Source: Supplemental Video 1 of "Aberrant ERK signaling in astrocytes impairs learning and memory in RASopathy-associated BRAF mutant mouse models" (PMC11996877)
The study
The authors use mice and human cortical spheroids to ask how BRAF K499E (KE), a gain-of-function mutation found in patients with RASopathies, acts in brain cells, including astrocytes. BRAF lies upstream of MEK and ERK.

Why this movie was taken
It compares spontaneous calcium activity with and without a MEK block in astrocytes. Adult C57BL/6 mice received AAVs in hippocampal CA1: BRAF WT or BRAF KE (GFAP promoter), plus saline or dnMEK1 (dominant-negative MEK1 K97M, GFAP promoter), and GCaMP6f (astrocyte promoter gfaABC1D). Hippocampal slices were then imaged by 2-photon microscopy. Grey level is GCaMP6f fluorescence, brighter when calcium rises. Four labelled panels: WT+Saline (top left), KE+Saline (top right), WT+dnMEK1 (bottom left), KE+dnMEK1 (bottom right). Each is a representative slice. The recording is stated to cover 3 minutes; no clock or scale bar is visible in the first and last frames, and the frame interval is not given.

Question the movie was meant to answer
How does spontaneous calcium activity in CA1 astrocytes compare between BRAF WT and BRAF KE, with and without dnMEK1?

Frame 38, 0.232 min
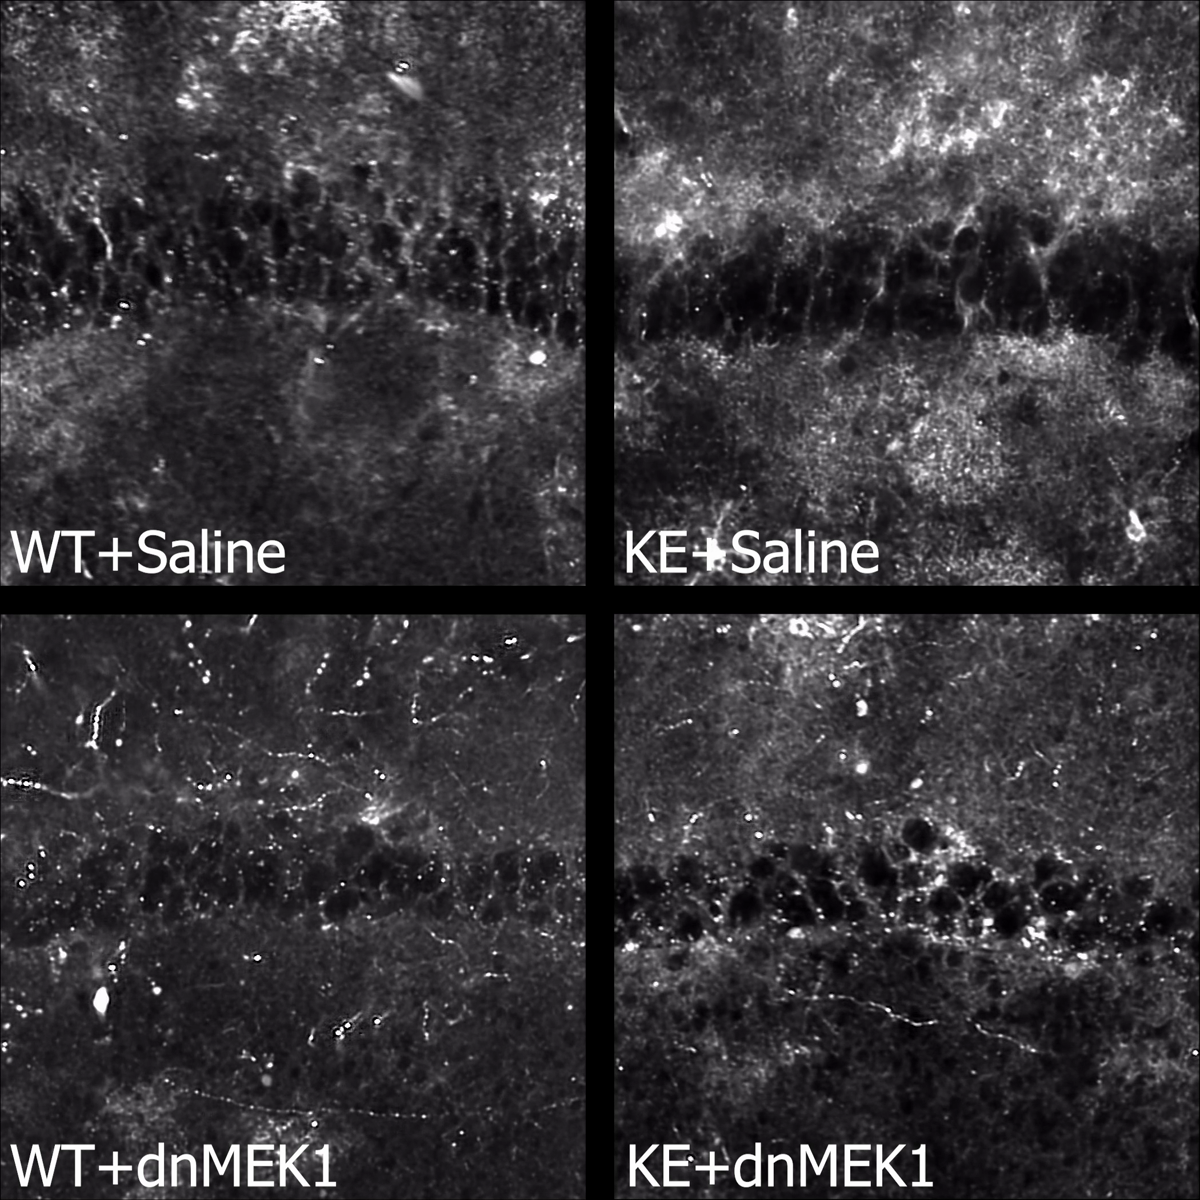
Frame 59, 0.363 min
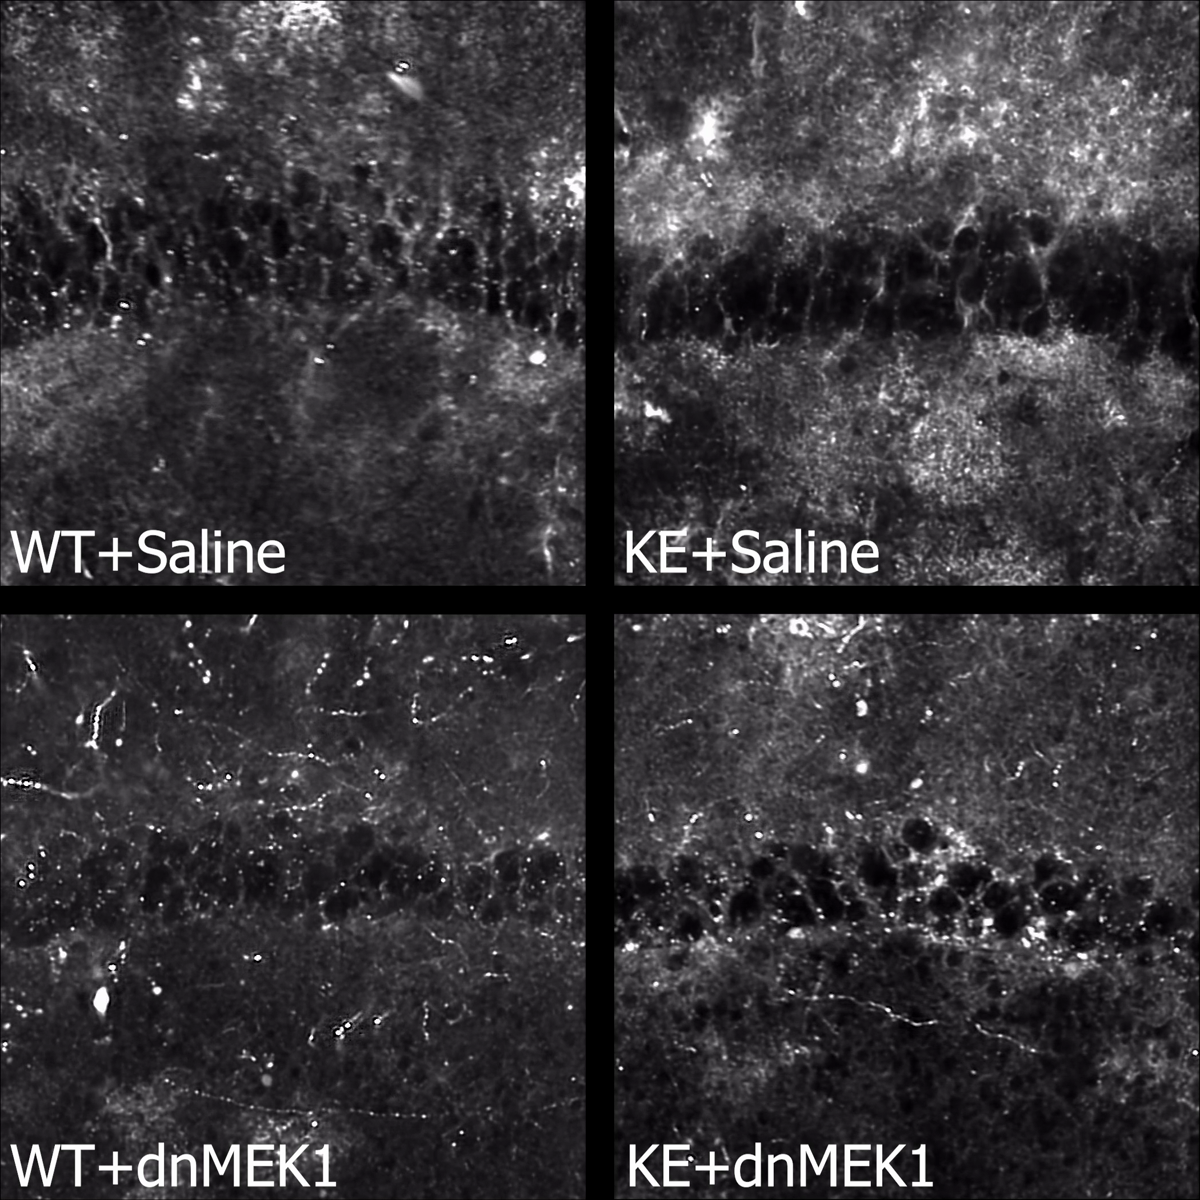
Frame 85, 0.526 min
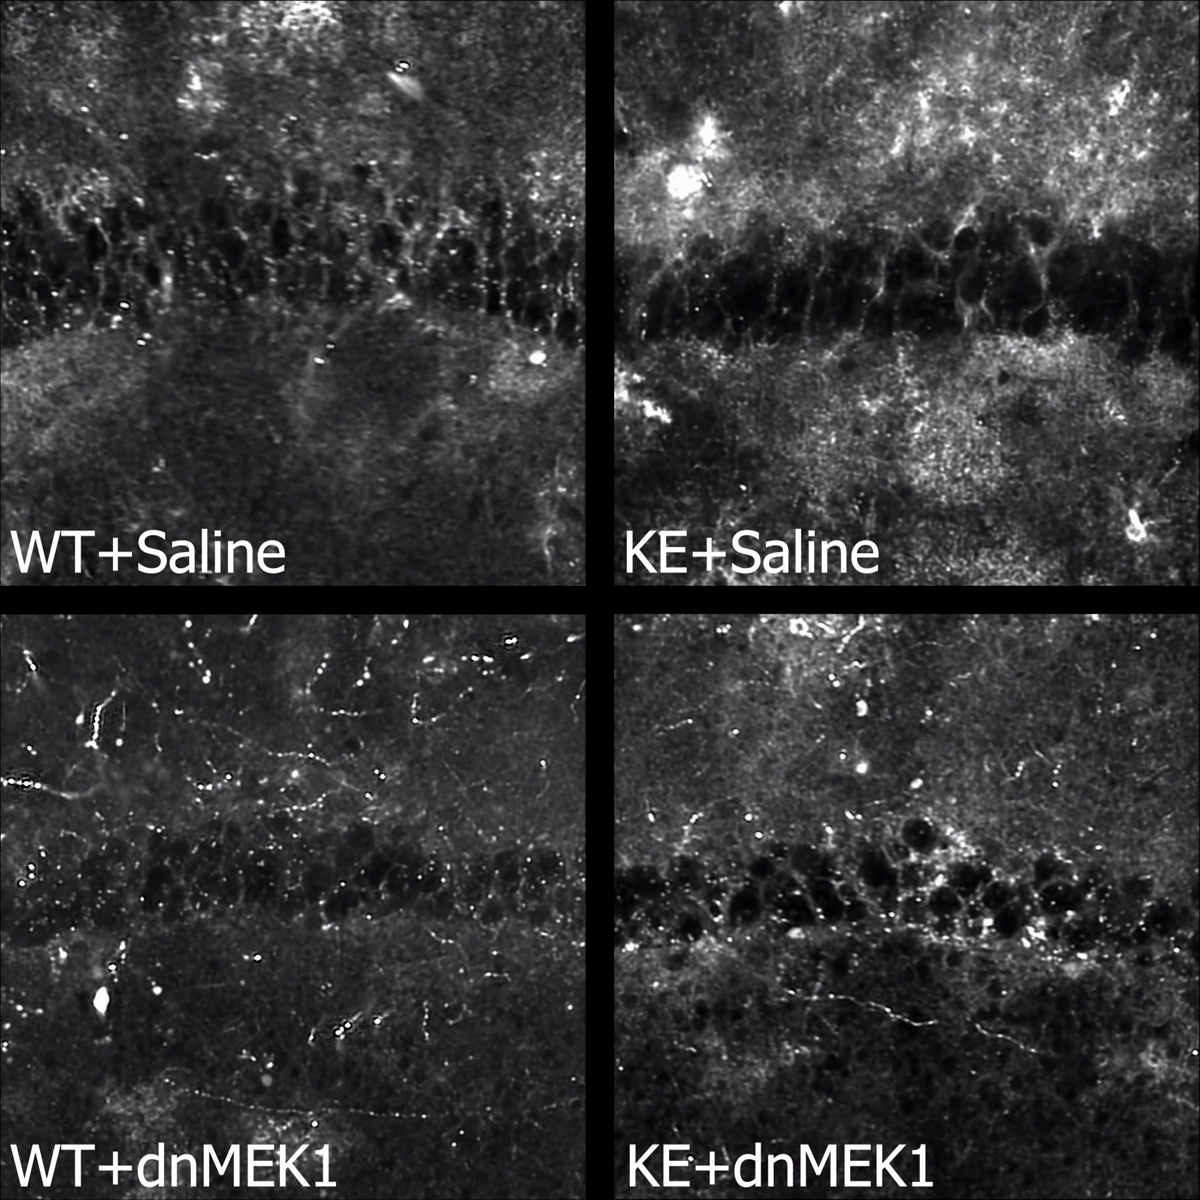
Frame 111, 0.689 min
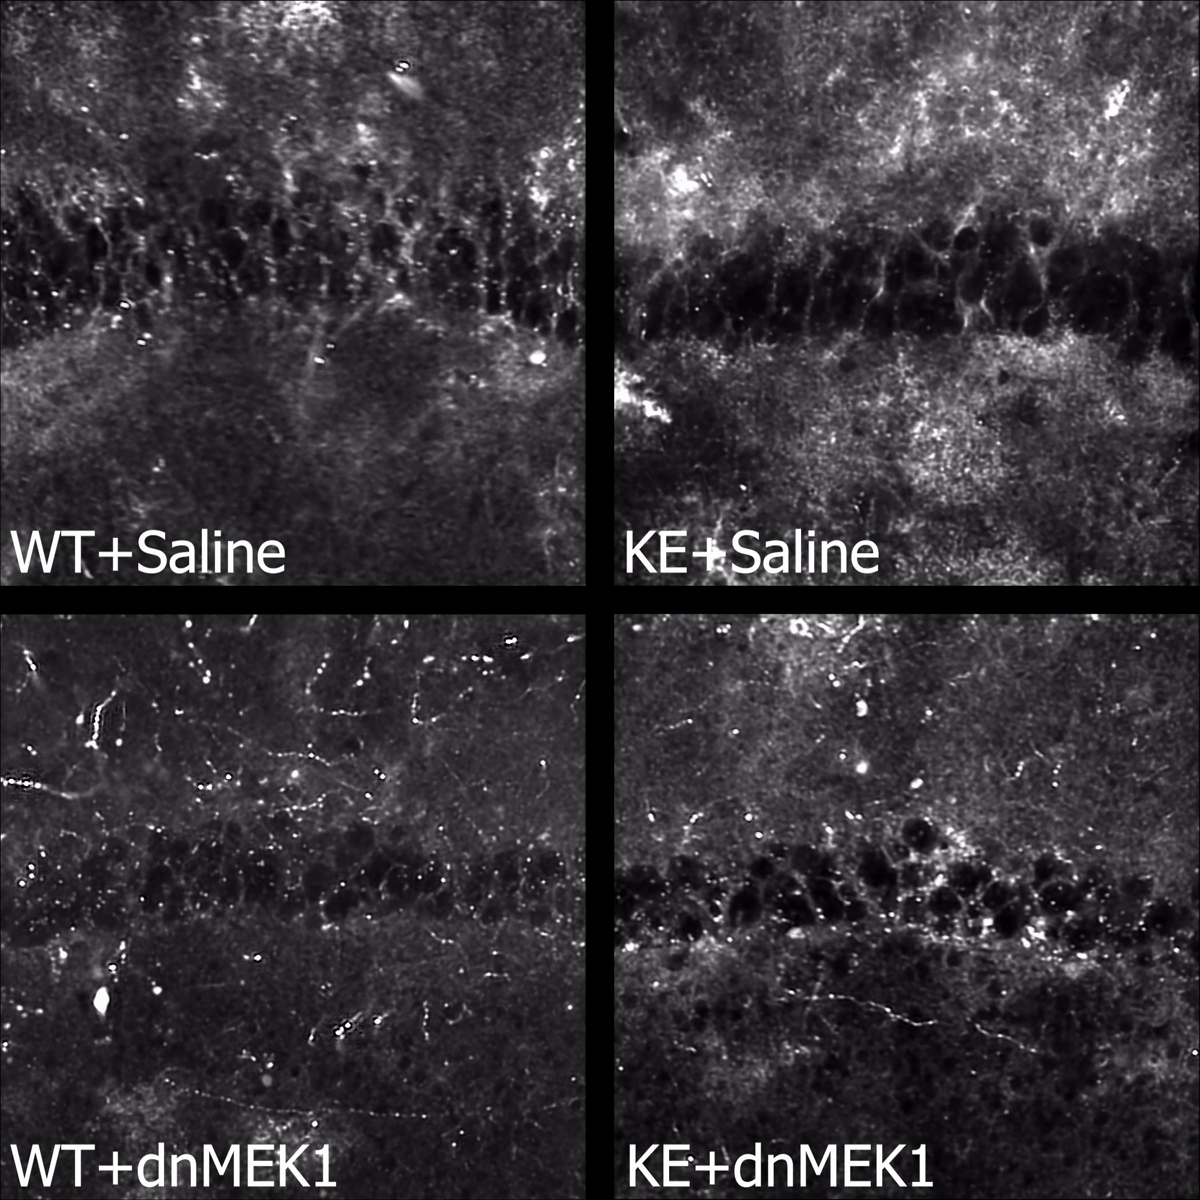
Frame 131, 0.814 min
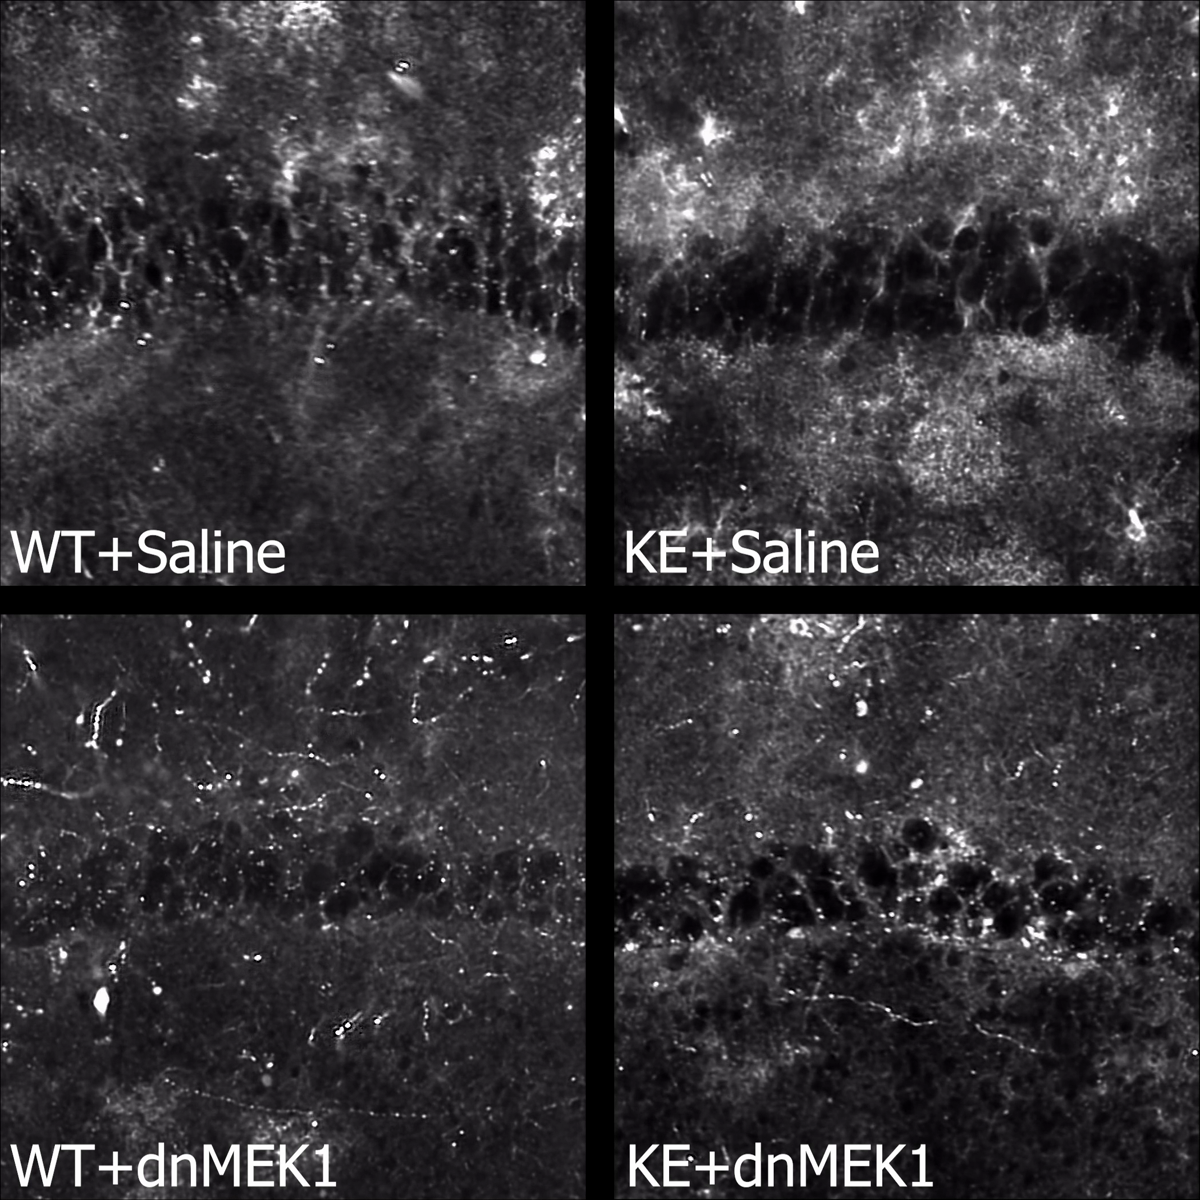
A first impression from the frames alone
One KE astrocyte domain acts as a local pacemaker whose interval stretches after long events and then resets. Seen: the same ring with radiating branches fires nine times. From my notes the intervals run roughly 18, 18, 18, 20, 25, 26, 18 and 18 s. The two longest waits follow the two longest events (about 1.5-1.7 and 1.9-2.2 min). Brief events, as at 0.23 min, are followed by waits of about 18 s. The quiet gap between one event's end and the next start seems to vary less than the start-to-start interval. Inference: a fixed recovery step after calcium clears (ER refilling or IP3 receptor recovery) would give this, and random input would not. The ring is smaller than the pyramidal cell gaps. It could be a soma with GCaMP excluded from the nucleus, or an endfoot around a capillary. With only eight intervals, the duration-interval link is a hypothesis.

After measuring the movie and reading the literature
Regular astrocyte flashes; no longer rest after long ones
One mutant-BRAF astrocyte flashes with calcium nine times in three minutes at fairly even spacing, but there is no evidence that longer flashes lengthen the rest that follows: the two long intervals are long mainly because they contain long flashes.

Mechanism is untestable in this movie: there is no drug, knockout, dye or long recording. Only timing can be judged.

The cell is real. In the KE+Saline slice a small ring with a thick stalk and fine branches, most likely an astrocyte soma with a dark nucleus, lights up nine times. Drift is below half a pixel, field brightness does not follow it, and the repeated frames are shared by all panels. The first reader's intervals were accurate: 18.6, 18.3, 21.3, 18.4, 26.5, 25.7, 17.4 and 17.7 s.

The interpretation is not supported. An interval from start to start contains the event, so a long event stretches its own interval even if recovery is unaffected. With the event subtracted, the quiet time after each of the two longest events is 13.3 s, within the 12.9-16.9 s seen after the four shortest. The third-longest event precedes the shortest gap, 8.1 s. Gap against duration has slope -0.26 (95% CI -0.93 to +0.40), and shuffling reproduces the observed duration-interval correlation (0.75 observed, 0.82 by shuffling). Across 30 repetitive sites in two movies, 152 pairs, rho is -0.003, with 13 sites positive and 17 negative. Movie 3 had no usable site.

Some results cut against a tidy alternative. Gaps shorten through the recording (r -0.76, p 0.03), so a fixed recovery is not shown either; with that trend removed, the duration effect becomes weakly positive but not significant (partial r 0.20, p 0.66). A modest effect therefore remains possible in this cell.

What survives is regularity: interval CV 0.18, very unlikely for random events at a preselected site, less impressive for one picked from about 1,000 active spots. One other of the 23 repetitive sites in this movie matches it, also in KE+Saline and unsynchronised. KE sites as a group are not more regular than WT (p 0.46). A ring-centred pacemaker is doubtful, since the stalk leads by about 2-3 s in four of nine events, resembling conditional process-to-soma spread (PMC11089000).

The source paper reports about ten peaks per region in KE astrocytes (Supplemental Figure 22) and area under the curve (Figure 5), but no interval analysis. Random triggering after a recovery near 20 s, with some cells spiking regularly, is already described for astrocytes (PMC2917103). Absolute times rest on the 3-minute video legend, as the figures describe 5-minute recordings. This is one example of a known behaviour, not a new rule.

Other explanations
1. Longer recovery after long events (the reader's title). Against: slope -0.26, pooled rho about 0, second regular KE site r -0.81. For: weakly positive partial r once the time trend is removed, not significant. About 8%.
2. Fixed recovery gap regardless of size (the reader's reason text). Against: gaps span 8-17 s at half height and 4-13.5 s at 30%, their CV is no smaller than the interval's, and they shrink with time. A minimum recovery remains possible; a fixed one is not shown.
3. Strict clock. Against: residual SD 3.3 s on a 21.2 s fit; lag-1 interval correlation 0.12, no compensation. About 5%.
4. Outside drive (neurons or neighbouring cells). Not coupled to field brightness; the early stalk rise in 4 of 9 events fits it partly. Not testable further here. About 10%.
5. Motion, focus or display artefact. Excluded for the nine events. Under 2%.
6. Endfoot round a capillary instead of soma. Branches radiating from the ring favour a soma; no dye. About 15%; concerns identity, not timing.
7. Selection of a regular site by eye among many: contributes.

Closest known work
Nearest: PMC2917103 (opened by passages), spontaneous spiking in single cultured astrocytes, modelled as random wave nucleation after a deterministic recovery of about 20 s; some cells spike fast and regularly near the recovery time. Same: spontaneous astrocyte spikes, intervals near 20 s, a regular extreme. Differs: culture, no BRAF mutation. What is left as new: only one KE slice example, no new rule.
PMC11089000 (opened by passages): hippocampal astrocyte signals pass conditionally from processes to soma over seconds, and propagation in low-arousal events falls with recent activity; resembles the stalk lead. In vivo, not slice.
PMC3893197 (opened by passages): slow spontaneous oscillations in astrocytes of striatal slices; rates and durations, no gap analysis in the passages read.
PMC11996877 (source, opened): more peaks and area in KE.
PMC6277884 (title and opening only): more long-lasting spontaneous transients in epileptic hippocampal astrocytes.

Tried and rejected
Duration or integral predicting next gap: no, at several thresholds, in ring and stalk, with and without repeated frames, and after removing the time trend. Duration predicting the previous interval: ring r about 0.2. In the stalk, shorter previous gap goes with a longer event (r -0.72 to -0.88), but the ring gives only -0.21 to -0.53; post hoc, not claimed. Synchrony with the other regular KE site: zero-lag r 0.01, best 0.12. Strict clock: rejected. KE sites more regular than others: no. Matching grid traces to Figure 5F by eye: no convincing match. Correction to my first draft: KE+Saline sites span CV 0.18-0.88, not 0.18-0.53.

